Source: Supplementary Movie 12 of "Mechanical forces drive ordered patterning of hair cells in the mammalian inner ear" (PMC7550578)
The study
The authors film living explants of the mouse organ of Corti, the hearing organ, in which hair cells and supporting cells become arranged in a pattern during development. They combine imaging, mechanical models of the tissue and perturbations such as laser ablation.

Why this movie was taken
It is one of the laser ablation experiments, in which one or two cells are hit with a pulsed 355 nm UV laser (2000 short pulses over 2 s) and the apical surface is followed. The explant is from an embryonic day 17.5 ZO1-EGFP mouse; green marks ZO1, a tight junction protein that outlines each cell at its apical side. Cell types are told apart by shape: hair cells are more convex, supporting cells more concave. Single panel, confocal projection; the printed clock runs from 0 to 30 min over 31 frames, about 1 min apart. Scale bar probably 10 µm, as in the matching figure. The exact moment of ablation is not stated.

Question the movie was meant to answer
How do the apical areas of the surrounding hair cells and supporting cells behave after a cell is ablated?

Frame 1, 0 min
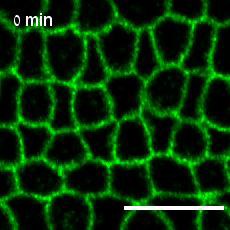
The outer hair cell region of the organ of Corti is a single epithelial sheet in which sensory hair cells alternate with supporting cells. Tight junctions seal all of their apices together, and ZO1-EGFP marks these junctions. At E17.5 the mosaic is almost in order: about three rows of rounded, convex hair cells are separated by narrow or concave-sided supporting cells, so hair cells rarely touch. The neighbours tell the rows apart. The large, U-shaped convex cells at one edge of the field are probably inner hair cells, and the single file of polygonal cells beside them is probably the pillar cells, which stand between inner and outer hair cells (PMC12571072). The outer hair cells touching that file are then the first row, and those farthest from it, bordered by lateral supporting cells, the third.

Each apical outline reflects a balance between junctional tension, maintained by actomyosin, and the cell's resistance to being compressed. Bulging hair cells pressing into supporting cells suggest that hair cells are the stiffer or more pressurised partner and that supporting cells are more deformable, though shape alone cannot prove this. Ablation tests it directly, because once a cell stops bearing load, its neighbours should reveal which type expands into the space and which holds its area.

For now the sheet looks intact. The junctional network is continuous, with no gap and no collapsed apex, so either the laser has not yet fired or its target has not yet responded. This frame therefore serves as the baseline, and it does not identify the target.

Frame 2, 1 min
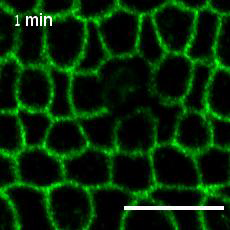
The laser fired between these frames and most clearly hit the second-row supporting cell, probably a Deiters' cell, wedged between two hair cells. Its apex no longer has a complete junctional ring, and only faint, disorganised ZO1 remains inside. The border it shared with the hair cell on its left has vanished, leaving that cell's outline open, and its other contacts are dim. UV bleaching of ZO1-EGFP could explain some of this, so a missing border does not prove a torn junction or a second dead cell.

The space has widened, not collapsed. The two flanking hair cells have moved apart by roughly 1 µm, and even the next supporting cells along the row are about 0.7 µm further apart. Such rapid recoil, reaching past the immediate neighbours, suggests that the junctions were under tension and are now pulled outward by the surrounding network, although brief swelling of the damaged cell could also push them. The flanking hair cell on the right stays rounded. On the pillar-cell side, the first-row hair cell's once flatter edge now domes into the space without a gain in its area, consistent with hair cells resisting compression. Closure has not begun.

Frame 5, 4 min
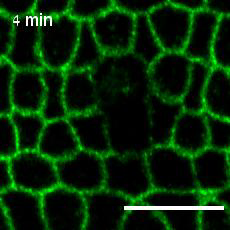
The lesion is still opening and now takes in a second cell: the first-row hair cell that touches the target is losing its junctional outline. Its dome-shaped border with the target was visible at 1 min, in fragments at 2 min and gone by 3 min, so the two apices now form one dark region. Loss this gradual suggests delayed death with junction breakdown, or the apex sinking out of the imaged plane, more than bleaching by the pulse alone. The earlier doming is therefore weak evidence for stiff hair cells, since that cell was already being injured.

The supporting cells just beyond the flanking hair cells are now about 1.1 µm further apart than before the pulse, more than half of it gained in the first minute. Fast recoil followed by slow creep fits a tensed, viscous sheet relaxing, although swelling of the dying cells could add to it.

The failing hair cell's side walls have faded and straightened, as expected if its outward push has dropped. By contrast, the right flanking second-row hair cell keeps its rounded form. The left one regained a wound-facing outline at 2 min, so its open border was not proof of death, but that outline is already fading again. The supporting cells beside the lost hair cell are only about 10% larger, and closure is still not evident.

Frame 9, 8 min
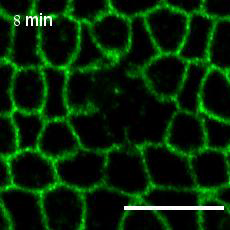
The tissue has begun to close in on the lesion. Spreading peaked at about 5 min. Since then the supporting cells beyond the two flanking hair cells have come back toward each other by about half a micrometre, with both sides approaching. The pillar-cell border of the failed first-row hair cell has also moved inward by about half a micrometre, consistent with contraction or neighbours pushing in.

The supporting cells look like the main deforming partners. In the first row, their faint wound-facing walls have broken up, and the one on the right has grown from about 13 to 18 µm² since 4 min. Those beside the third-row hair cell now reach under it. That hair cell also yields: its wound-facing edge has narrowed to a ZO1-rich tip and its apex has shrunk by about 15%. A short ZO1 strand rising from the lesion's pillar-cell border may be the first contact between the spreading supporting cells, or junction debris.

The right flanking hair cell has lost about a tenth of its area and is drawn to a point, with a stub of ZO1 reaching into the lesion, probably pulled through a surviving or re-forming junction. The left one has again lost its wound-facing outline, so its earlier recovery did not last and its integrity is uncertain. No continuous seal is visible yet.

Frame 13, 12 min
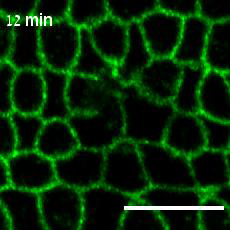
The supporting cells are now sealing the lesion by building a new tight junction between themselves. The two flanking the failed first-row hair cell have spread into its place, and the right one has reached about 23 µm², nearly twice its starting area. ZO1 appears between them as separate patches at 9 min, as a nearly continuous line at 10 min and as an unbroken line from 11 min, about 5 µm long and half as bright as intact borders. This makes the short strand at 8 min an early part of that contact, rather than debris. Where the line meets the pillar-cell border, that border arches inward by about 0.6 µm and the pillar cell behind it has enlarged by about a quarter, so the new junction probably already bears tension, or the pillar cell is pushing in.

A second seal forms on the third-row side: from 10 min the right flanking hair cell's stub is joined to the ZO1-rich tip of the third-row hair cell, bounding the supporting cell between them. That flanking hair cell is stretched toward the lesion, and the cells on both sides continue inward, by about 0.3 µm in total.

Closure is incomplete. The left flanking hair cell remains open toward the lesion. The diffuse ZO1 at its open side lies where disorganised ZO1 remained in the ablated cell, so it could belong to that cell's remnant. Its upper border has separated from the tip. It may be injured too.

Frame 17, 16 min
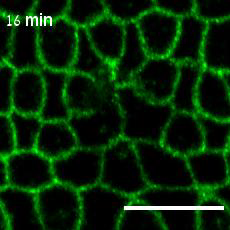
The supporting cells are consolidating the seal, and their new junctions now meet near the centre of the lesion. The junction between the two that replaced the first-row hair cell persists at roughly 4.5 µm, still about half as bright as intact borders. Its inner end nearly reaches the right flanking hair cell's stub and the strand below the third-row hair cell. At its other end, the peak in the pillar-cell border grew until about 14 min and then held, supporting the idea that the junction bears tension, probably through actomyosin. The cells on both sides have come in by another 0.2 µm or so and are almost back to their spacing before ablation.

The right flanking hair cell has regained nearly its original area, about 16 µm², while the shape of its tip still varies from minute to minute. The stub is a distinct line with a supporting cell on each side. I therefore now read the stub as mainly a new supporting cell–supporting cell junction, not a drawn-out hair cell apex. The hair cell is carried inward with the tissue without spreading into the gap. The third-row hair cell, by contrast, stays about a fifth smaller than at the start.

The left flanking hair cell remains the unsealed side: its upper border curls slightly inward, but its wound-facing side holds only diffuse ZO1, so delayed injury remains possible.

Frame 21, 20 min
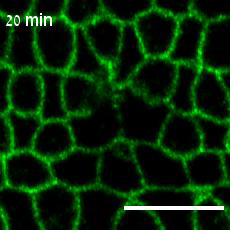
The supporting cells are still remodelling the seal, but the tissue has stopped moving inward: apart from a shared drift of the sheet, cells on both sides keep the same spacing, close to that before ablation. On the third-row side, the link between the strand below the third-row hair cell and the right flanking hair cell's stub is intact and steady, so the supporting cell between them has a nearly closed apical outline and holds about a third more area than at the start. The flanking hair cell still tapers toward this meeting point, so the junction probably still pulls on it.

The new junction between the two first-row supporting cells holds its length, but its ZO1 thins to patches by 19–20 min. Neighbouring borders do not dim with it, so this is probably local: the junction is immature, with tight junction protein still being exchanged or rearranged, though a small local tilt could contribute. The pillar-cell border remains peaked, arguing against complete release of tension.

The left flanking hair cell still lacks a wound-facing border. Its upper and lower borders end freely. Beyond them, however, ZO1 next to the meeting point has brightened by about three quarters since 12 min, so junctional material is gathering there, either from this cell, its neighbours or the remnant of the ablated one. Lasting injury and slow resealing both remain possible.

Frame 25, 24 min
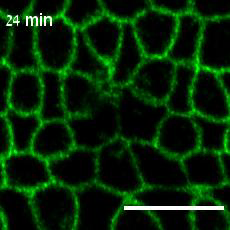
The supporting cells are holding the repair, with little further closing movement, but its junctions are not yet steady. The ZO1 line between the two first-row supporting cells is continuous again at 21–22 min, then fades by 24 min to about a quarter of the brightness of intact borders, its weakest so far, although a faint trace still reaches the peaked pillar-cell border. Neighbouring borders do not fade with it, so ZO1 is probably still being exchanged or rearranged there. On the third-row side, the stub beside the right flanking hair cell straightens into a flatter supporting cell–supporting cell contact.

The first-row hair cell on the right has been rounding up, its once straighter lesion-facing wall now doming into the supporting cell next to it. Its apex is also almost a fifth larger than at the start. The dome fits a hair cell that stays pressurised while its supporting cell yields, but the growth shows that this hair cell is not holding a fixed area. Cells along the row come together only slightly, by about 0.2 µm.

Around the left flanking hair cell, diffuse ZO1 is resolving into short strands toward the central meeting point, perhaps attempted resealing. Its lower border still ends freely, so it remains open.

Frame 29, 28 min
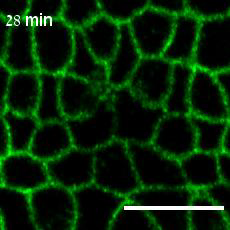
The supporting cells continue to occupy the vacated space, while the hair cells around the repair have settled to different sizes. The ZO1 mass beneath the third-row hair cell has resolved into a single thin line running to the central meeting point, so two supporting cells share a cleaner junction there. That hair cell's tip is slightly blunter, but its apex is still about a fifth smaller than at the start, so it has not recovered. The right flanking hair cell is back near its original area, and the first-row hair cell on the right has grown by about a fifth. Convex hair cells pressing on softer neighbours would explain the shapes, but not why one shrinks and another grows. Their unequal loads after the loss probably matter too.

The clearest new change is in the left flanking hair cell: its free lower border was still straight at 26 min, then curls up toward the meeting point by 28 min. This favours slow resealing over lasting injury, although its wound-facing side remains diffuse.

The junction between the first-row supporting cells strengthens at 25–26 min, then turns patchy again at 27–28 min, so it is still immature. Its pillar-cell anchor remains peaked, and net inward movement is minimal.

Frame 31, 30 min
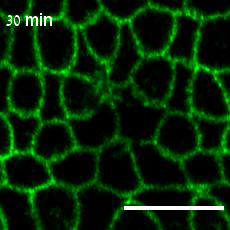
The supporting cells end the movie holding the vacated space with a seal that is still changing. ZO1 between the two first-row supporting cells becomes a nearly continuous line again by 29 min and stays so, slightly bowed, but it is no brighter than at 26 min and dimmer than when the junction first formed. Just beside its pillar-cell anchor, the old border dims at 29 min and shows a short gap at 30 min. This could be local junction remodelling or a focus change, and one frame cannot establish a leak.

The right flanking hair cell is rounder, with a better-defined lesion-facing wall, and is back to its original area. The left one keeps its upward-curled lower border, and ZO1 beside the meeting point is now more than twice as bright as at 12 min, supporting gradual resealing, but its lesion-facing side remains open and diffuse.

Over 30 min the first-row supporting cells grew most, the right one to nearly twice and the left one to about one and a half times its area, and the pillar cell between them gained about a quarter. Surviving hair cells changed less: none in the right flanking cell, a loss of a fifth in the third row and a gain of nearly a quarter in the first row. This is consistent with supporting cells being more deformable. Complete sealing is not shown.

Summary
Hair cells and supporting cells share a continuous network of tight junctions under tension, in which convex hair cells press into more deformable supporting cells (0 min). The laser evidently fired before 1 min. A second-row supporting cell lost its junctional ring and its space widened, quickly at first and then slowly until about 5 min, when the next supporting cells along the row stood 1.2 µm further apart. This suggests recoil of a tensed sheet, although swelling could contribute. The adjoining first-row hair cell, on the pillar-cell side, lost its border with the target by 3 min and merged with the lesion by 4 min. From about 6 min both sides moved back inward, returning to their original spacing by about 16 min, while neighbouring supporting cells spread. The two flanking the lost hair cell met and assembled a new junction, patchy at 9 min and unbroken by 11 min. Supporting cells on the third-row side formed a second seal from 10 min. Inward movement then nearly stopped, while ZO1 at the first seal repeatedly thinned and recovered. At 30 min, supporting cells filled most of the space, but the left flanking hair cell remained incompletely sealed.

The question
The movie answers partly. Supporting cells provide most of the replacement area. Of the two beside the lost hair cell, the right one nearly doubles, from about 12 to 23 µm², almost all of it between 4 and 12 min. The left one grows about one and a half times, its boundary being unclear until 26 min. One on the third-row side gains about a third, and the pillar cell bordering the lesion about a quarter. They hold this to 30 min. The right flanking hair cell, although it borders the lesion, is displaced and dips by about a tenth but ends at its original area. The third-row hair cell shrinks by a fifth by 8 min and stays small, while the first-row hair cell on the right grows by nearly a quarter, so hair cell areas are not strictly fixed. This fits more deformable supporting cells, in line with the spreading of supporting cells that form new junctions when hair cells are lost (PMC4891731), but active spreading would look similar. One lesion, two lost cells, a damaged neighbour and areas traced from outlines that are partly faint limit the conclusion.

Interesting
1. The first-row hair cell loses its junctions over minutes, after the supporting cell. This could mean loss of mechanical support, spreading injury or direct laser damage. The delay is fairly certain, its cause is not. Calcium and membrane-integrity dyes, with varied laser position and energy, could separate these.

2. The new supporting cell junction coincides with an inward peak in the pillar-cell border and an enlarged pillar cell behind it. The peak forms by about 14 min and holds while the junction's ZO1 falls as low as a quarter of that at intact borders and recovers. The junction probably bears tension before its ZO1 stabilises, although the pillar cell may push instead. Nearby borders do not fluctuate with it, so field-wide focus is an unlikely cause. Myosin imaging, cutting the junction to measure recoil, and ZO1 photobleaching with z-stacks would test this.

3. The left flanking hair cell regained its wound-facing outline at 2 min and lost it again. ZO1 then more than doubles beside its open side between 12 and 30 min, forming short strands, and its lower border curls inward by 28 min. It may be rebuilding a junction or slowly failing, or the ZO1 may gather on the remnant of the ablated cell. I favour repair with low confidence. Longer imaging with membrane, viability and permeability markers would decide.

